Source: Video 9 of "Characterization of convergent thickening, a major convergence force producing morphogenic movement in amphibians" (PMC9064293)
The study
The authors examine tissue movements of the marginal zone, the ring of tissue around the vegetal endoderm of the Xenopus laevis gastrula, using explants, whole embryos and mechanical measurements. They distinguish the involuting marginal zone (IMZ: deep presumptive mesoderm under a superficial epithelium) from the non-involuting marginal zone (NIMZ: ectoderm) just above it.

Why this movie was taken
It films the two regions isolated from each other. Sandwich explants of the ventral half of the marginal zone, with most presumptive bottle cells removed, were cut into NIMZ and IMZ pieces; two pieces of the same kind were then joined at their newly cut edges and healed together. One double NIMZ and one double IMZ explant are shown side by side from above; caption order suggests NIMZ left, IMZ right, but no label confirms this. The seam between joined pieces runs roughly vertically. Greyscale surface view, no fluorescent marker described. Starts about 1 h after gastrulation onset (G + 1 h), 3 min per frame, 8.9 h in total. Scale bar 500 µm.

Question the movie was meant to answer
How do the shape and surface of each isolated region change over time, and do the two regions behave alike or differently?

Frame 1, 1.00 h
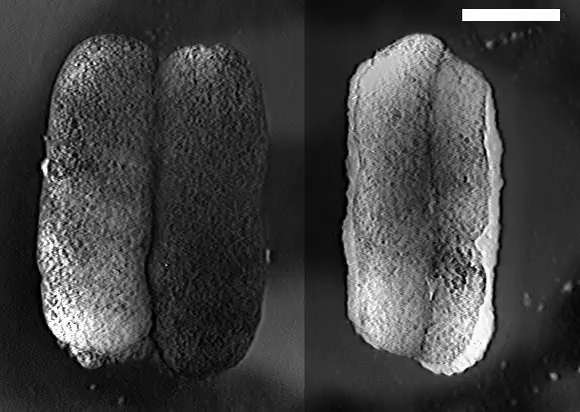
Each explant joins two matching strips from the ventral marginal zone, a superficial epithelium enclosing deep cells. The seam joins the newly cut edges, so it should lie along the old NIMZ–IMZ boundary, and the explant's long axis should correspond to the embryo's circumference. In the embryo, the marginal ring must shrink around the vegetal endoderm as the IMZ rolls inside and the NIMZ ectoderm spreads to replace it. Earlier work suggests that deep ventral IMZ cells help by convergent thickening, in which tissue narrows around the circumference and grows thicker. Isolating the regions asks which generates shape change by itself: convergence should shorten an explant along its seam.

At G + 1 h both explants are still elongate, about 1.7 mm long, and their halves meet at a groove, so the surfaces have not fully merged. The presumptive NIMZ pair has plump, rounded halves with finely textured epithelium. The narrower pair has a smooth pale rim along its outer margin, probably exposed deep cells or residual vegetal tissue. That would fit IMZ pieces with their vegetal edges outward, supporting the assumed identity. A coarse, dark patch near one margin may be remaining bottle cells constricting their apices, though uneven healing is possible. Neither shape yet demonstrates convergence.

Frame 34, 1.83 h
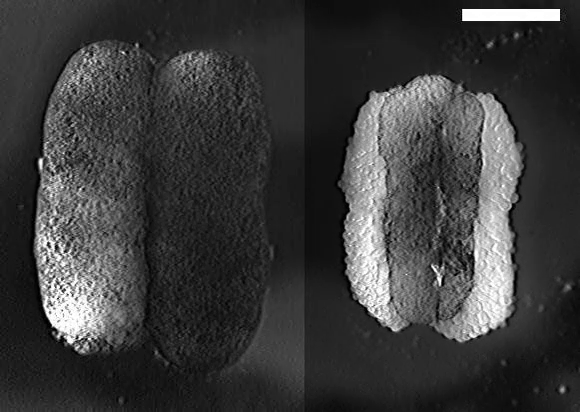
The presumptive IMZ explant is now converging on its own. It shortens along the seam from about 1.7 to 1.4 mm, fastest in the first 15-20 minutes and then more slowly, while widening only slightly. With a modest gain in width, tissue has probably moved into depth, as convergent thickening predicts, though this surface view cannot measure thickness. Deep cells, rather than the epithelium, probably drive this. The presumptive NIMZ pair shortens by only a few percent, which supports the assumed identities and argues against generic wound rounding as the main cause.

Across the IMZ pair, the epithelium also narrows, while its pale margins broaden into bands of large, rounded cells. This fits exposed deep mesoderm or vegetal endoderm, now bulging out or rolling into view as the epithelium retracts or contracts. The dark, coarse patch persists without spreading, so bottle-cell constriction there could contribute only locally, whereas shortening involves the whole explant.

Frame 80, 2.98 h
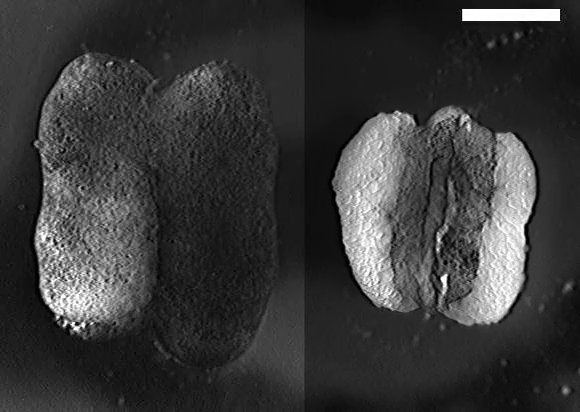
The presumptive IMZ keeps converging, shortening fairly steadily from about 1.4 to 1.1 mm along the seam. Widening comes mostly after about 2.4 h, bringing the explant to about 1.0 mm wide and nearly as wide as long. Its projected area still falls by about a tenth, so sideways spreading cannot account for the shortening. Tissue is probably moving into depth, as convergent thickening predicts, perhaps as deep cells pack together and tissue surface tension rises. The presumptive NIMZ shortens by only about 5% end to end, but its joined line shortens by roughly 10%, so the ends of its two halves begin to splay apart.

The pale margins account for most of the IMZ widening. Their protruding cells settle into a smoother outline, suggesting that the exposed cells become more cohesive. The epithelium stops narrowing overall, but a smooth ridge rises along the seam from about 2.4–2.6 h. Simple passive compression by shortening should buckle it across the seam, so the sheet is probably also squeezed from the sides or drawn into the seam. The bright, ragged line beside the ridge had begun as specks in the seam, so it looks more like the free lip of imperfectly joined epithelium, or loose surface material, than a compression crease. The coarse patch darkens but stays local, consistent with a few bottle cells still constricting.

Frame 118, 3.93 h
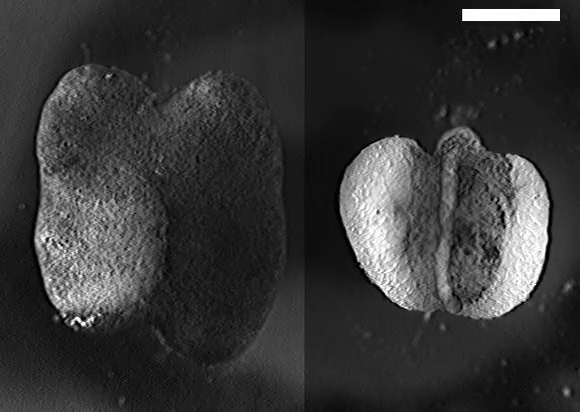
The presumptive IMZ is still converging, but more slowly: it shortens from about 1.1 to just under 1.0 mm along the seam and widens only slightly, so it is now wider than long. The pale margins round into smooth lobes, consistent with cohesive deep cells still packing together, while a small central knob at one end of the seam lags behind. The presumptive NIMZ shortens by only about 4% end to end, but the notch between its halves deepens, from about 0.16 to 0.20 mm. Its tissue therefore converges more along the seam, the old border with the IMZ, than along its outer margins.

The IMZ epithelium is rearranging. One seam-parallel crease consolidates into a smooth ridge. Beside it, the bright ragged edge springs about 0.1 mm away from the seam within 3 min at about 3.4 h, then creeps on toward the pale margin, leaving an oval of dark surface exposed. That jump is too fast for crawling cells, so it was probably a free lip or thin film recoiling once it came loose. The coarse dark patch lies within this oval, still compatible with local bottle-cell constriction.

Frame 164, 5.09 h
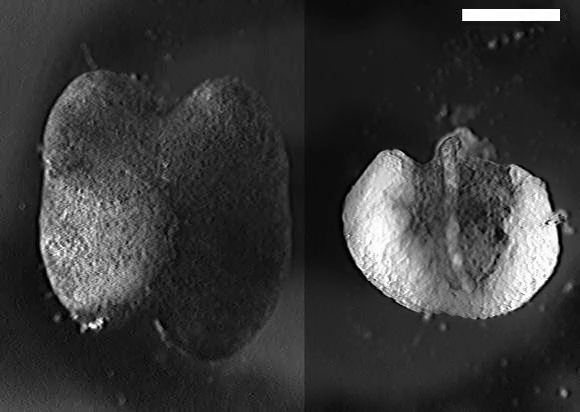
The presumptive IMZ is still shortening, but slowly. Its lobes lose about 7-8% along the seam, to roughly 0.85 mm, and width barely grows, to about 1.1 mm. Now its two pale margins join across one seam end. The cleft there fills by about 4.5 h, and the epithelium withdraws from that edge, leaving a pale horseshoe around it. Cohesive deep or vegetal cells are probably rounding up and merging, whether by spreading or as the epithelium is drawn inward. The knob keeps the other end open. The presumptive NIMZ shortens by about 3%. A dent in its outer margin smooths, which looks like slow rounding, yet the notch between its halves keeps deepening as the seam goes on shortening faster than the margins.

Between 3.93 and 4.13 h, part of the loosened edge abruptly leaves the oval's border and swings across the pale margin within about 9 min, leaving a beaded line that runs to loose material outside. The line then fades from its inner end. Such speed suggests a detaching strand, film or torn lip of epithelium rather than cells migrating.

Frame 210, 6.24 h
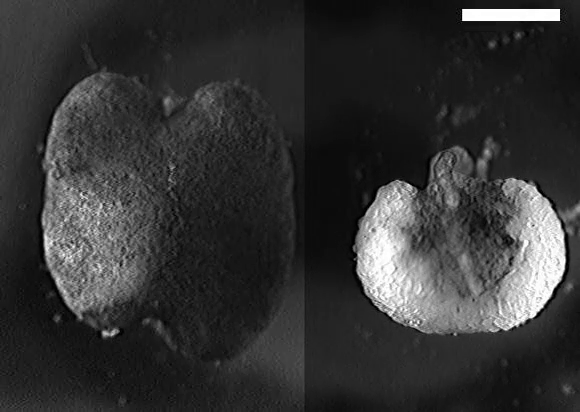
The presumptive IMZ is still compacting slowly. Its lobes lose another 8% or so along the seam, to about 0.8 mm, while width falls slightly, to just under 1.1 mm. Because its projected area shrinks, tissue has probably moved into depth rather than spread sideways, as cohesive deep cells round up; some shed cells could contribute. The presumptive NIMZ barely changes in length or width, so the regions still behave differently.

The IMZ epithelium's smooth ridge loses definition, first in its middle around 5.5–5.7 h, leaving a knob-side stub and an oblique remnant. The fold is probably flattening or sinking into the sheet. The pale belt broadens at the closed end and looks more cobbled, while the knob stands out further as the lobes draw back beside it. The beaded line disappears by about 5.5 h and its loose material drifts off, which makes a thin shed strand more plausible than a large flap.

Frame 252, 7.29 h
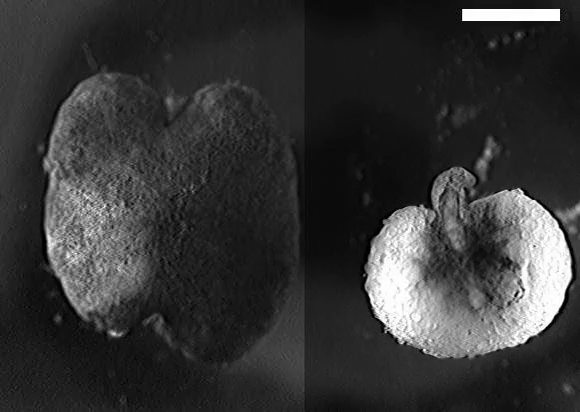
The presumptive IMZ has stopped shortening overall, and its activity is now mostly redistribution of its surface. One lobe keeps roughly its length along the seam while the other lengthens slightly, to about 0.85 mm. Width stays near 1.05 mm, so the explant becomes rounder without clearly losing more projected area. Convergence has probably approached its limit, with cohesive deep cells now settling toward a minimal surface.

The pigmented epithelium still loses ground. The pale belt encroaches from the closed end and, later, from the lobe beside the knob, where it covers the edge from about 6.9 h. The remaining sheet darkens centrally and its oval shrinks, suggesting it is contracting or being drawn inward while deep cells spread over it; surface shading could exaggerate this. The knob hooks over and its neck narrows, continuous with a smooth fold reaching into the dark centre, while the oblique ridge remnant dwindles to a small bump.

The presumptive NIMZ barely changes overall size, though its surface still draws together a little along the seam. The pale specks there leave the seam from about 6.3 h and slide roughly 0.15 mm over one half, farther than the epithelium beneath them, so they are probably loose material being shed rather than cells of the healing joint.

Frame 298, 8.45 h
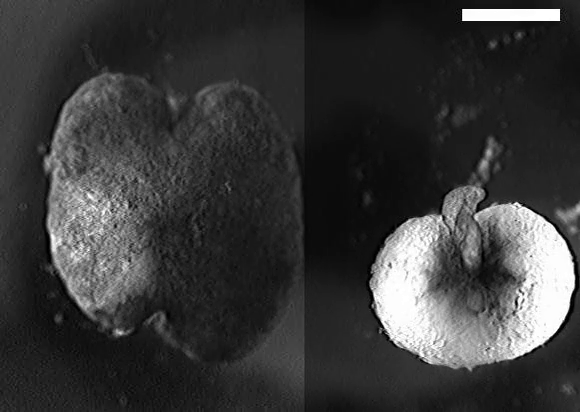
The presumptive IMZ holds its converged shape, with length and width changing by only about 2-3%, so convergence is essentially finished. What continues is the gathering of its pigmented epithelium. The row of dark gaps along the oval's edge, already present as this interval begins, becomes more distinct after the pale streak beside it vanishes around 8.1–8.4 h. The dark area shrinks by roughly a fifth to a smaller, star-shaped centre with fine radial creases. Creases pointing inward suggest the sheet is being drawn toward one focus, by its own contraction or by sinking under the cohesive deep cells around it, though shading in a central hollow could add to the darkness.

The lobes also close around the knob, which sinks toward the explant until about 7.9 h and then stays put. The fold running from it becomes a plump, blunt-ended tongue, probably epithelium bunched up as its surroundings contract.

The presumptive NIMZ keeps its overall size, but the notch between its halves deepens from about 0.24 to 0.28 mm, so tissue along the seam is still converging slowly while the outer margins are not. The two isolated regions still differ: only the IMZ converged strongly throughout.

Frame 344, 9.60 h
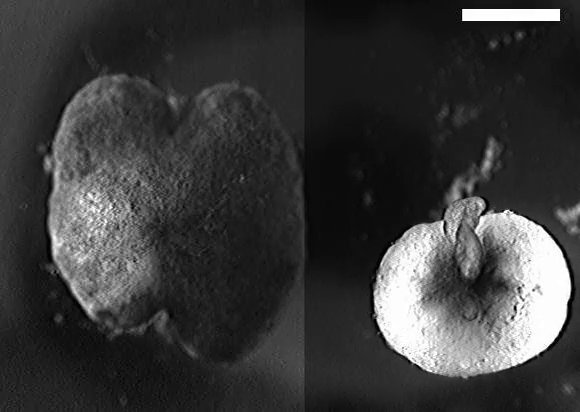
The presumptive IMZ holds a stable, compact shape, so convergence is over. Its length along the seam stays near 0.85 mm while width eases by about 3% to roughly 1.0 mm, consistent with cohesive deep cells settling rather than a new round of shortening. From its start it has halved along the seam. The presumptive NIMZ has lost only about 17% end to end, but roughly 40% along the seam itself, so strong convergence of the whole tissue is a property the IMZ retains without its neighbour, whereas NIMZ convergence is confined mostly to the old IMZ border.

The IMZ epithelium changes only locally. The tongue of bunched epithelium narrows toward the knob and swells at its inner end, becoming a teardrop more distinct from the knob, probably as surrounding tissue pinches its base. The dark centre shrinks by a further 12-15% and its row of gaps persists, so gathering has slowed but not stopped. A small dark cluster appears on the adjacent pale lobe at about 8.8–9.0 h and remains; it may be pigmented cells surfacing or debris sticking.

The presumptive NIMZ keeps its size and end notches, but faint creases now radiate from a point near its seam. They fit an epithelium pulled toward the middle of the shortening seam, though contraction of the sheet or of residual IMZ cells left at the cut could do this.

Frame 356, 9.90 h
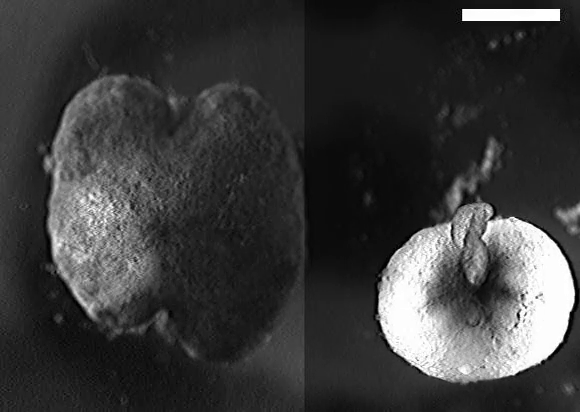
The presumptive IMZ is close to mechanical rest: it keeps its rounded form, about 0.85 mm along the seam and 1.0 mm wide, and its lobes, dark centre and row of gaps move together as the whole explant shifts slightly. Cohesive deep cells probably now hold a compact, low-surface-area shape, with little net force left to remodel its outline. The epithelium is still creeping inward, since its star-shaped centre loses another 5% or so in area. The tongue's outer end becomes blunter where it meets the knob, probably a minor relaxation of that bunched tissue.

The presumptive NIMZ keeps its size, about 1.5 mm long, and both end notches. Its radiating creases persist to 9.90 h and point at least as clearly toward the focus on the seam, so they are not a passing contrast effect; they support a weak, lasting inward pull there. The regional difference therefore persists: isolated IMZ converged strongly as a whole and then stopped, whereas isolated NIMZ converged mainly along its joined edge. One explant of each, seen from above, cannot establish how thick the IMZ became.

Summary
The ventral IMZ carries its own convergence machinery, whereas the NIMZ beside it converges weakly and mainly at its joined edge. From 1.00 to 2.98 h, the presumptive IMZ pair shortened along its seam from about 1.7 to 1.1 mm and widened from 0.8 to 1.0 mm. Shortening then slowed, reaching about 0.8 mm at 6.24 h, and had stopped by 7.29 h. The explant ended as a smooth, rounded body about 0.85 by 1.0 mm. Its projected area fell by more than a third, so tissue probably moved into depth, as convergent thickening predicts. Cohesive deep cells raising tissue surface tension are the likely drivers.

The IMZ epithelium folded from about 2.4 h and retreated as pale, large-celled margins expanded, joining across one seam end by about 4.5 h. By 8.45 h it was a small dark star, with a bunched tongue leading to a projecting knob, and it was still shrinking slowly at the end.

The presumptive NIMZ healed along its seam, shortened slowly end to end from about 1.8 to 1.5 mm and widened about 10%, keeping a fine, even surface. Its seam shortened much more, by roughly 40%, so its halves splayed apart at their ends.

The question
The two regions behave differently, and the movie answers this clearly for outline and surface. The IMZ halves along its seam and rounds up while its pigmented epithelium folds and gathers; compare 1.00, 2.98 and 6.24 h, then 9.90 h. The NIMZ loses only about 17% of its length, becomes more deeply two-lobed and keeps a continuous epithelium. Strong convergence is therefore retained by isolated IMZ.

The mechanism is answered only partly. Thickness is never seen here, cell movements are not resolved, and there is one explant of each kind. A side-view movie of such explants in the same study supports thickening: the explant with large-celled pale margins grows from about 0.7 to 1.0 mm tall (a small peak on top included), while the other stays low. The region identities rest on caption order, although the pale vegetal-type margins and strong convergence support them.

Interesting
1. *IMZ epithelium gathers to one focus.* The star and radial creases at 8.45 h could mean apical contraction, or deep or vegetal cells spreading over a passive sheet. In the study's ventral sandwich with both regions together, a pale surface also replaces pigmented epithelium on the vegetal side, so retreat is not peculiar to isolation. I am confident of the retreat, but not of the cause. Lineage-labelled epithelium, confocal sections and local myosin inhibition would separate these.

2. *NIMZ seam shortens and its end notch deepens.* The clearer notch grows from about 0.13 to 0.29 mm although the seam heals, and creases point to a focus on the seam to the end. Liquid-like tissue should round its notches away. Convergence may be graded toward the IMZ border, a few IMZ cells may remain at the cut, or healing epithelium may contract there. I am confident of the shortening, but not of the cause. Mesoderm markers at the seam, cuts placed farther from the IMZ, and explants without epithelium would test this.

3. *IMZ shortening begins fast.* It was quickest in the first 15–20 minutes of filming, at roughly 40% per hour. Giant explants recoil at about 600% per hour for the first three minutes after cutting, then converge at about 10% per hour [PMC5896886], so simple elastic recoil should be faster and briefer than this. Release from compression during healing, followed by active convergence, remains possible. My confidence is low. Laser cuts before isolation, varied healing times and actomyosin inhibition would distinguish passive recoil from active shortening.

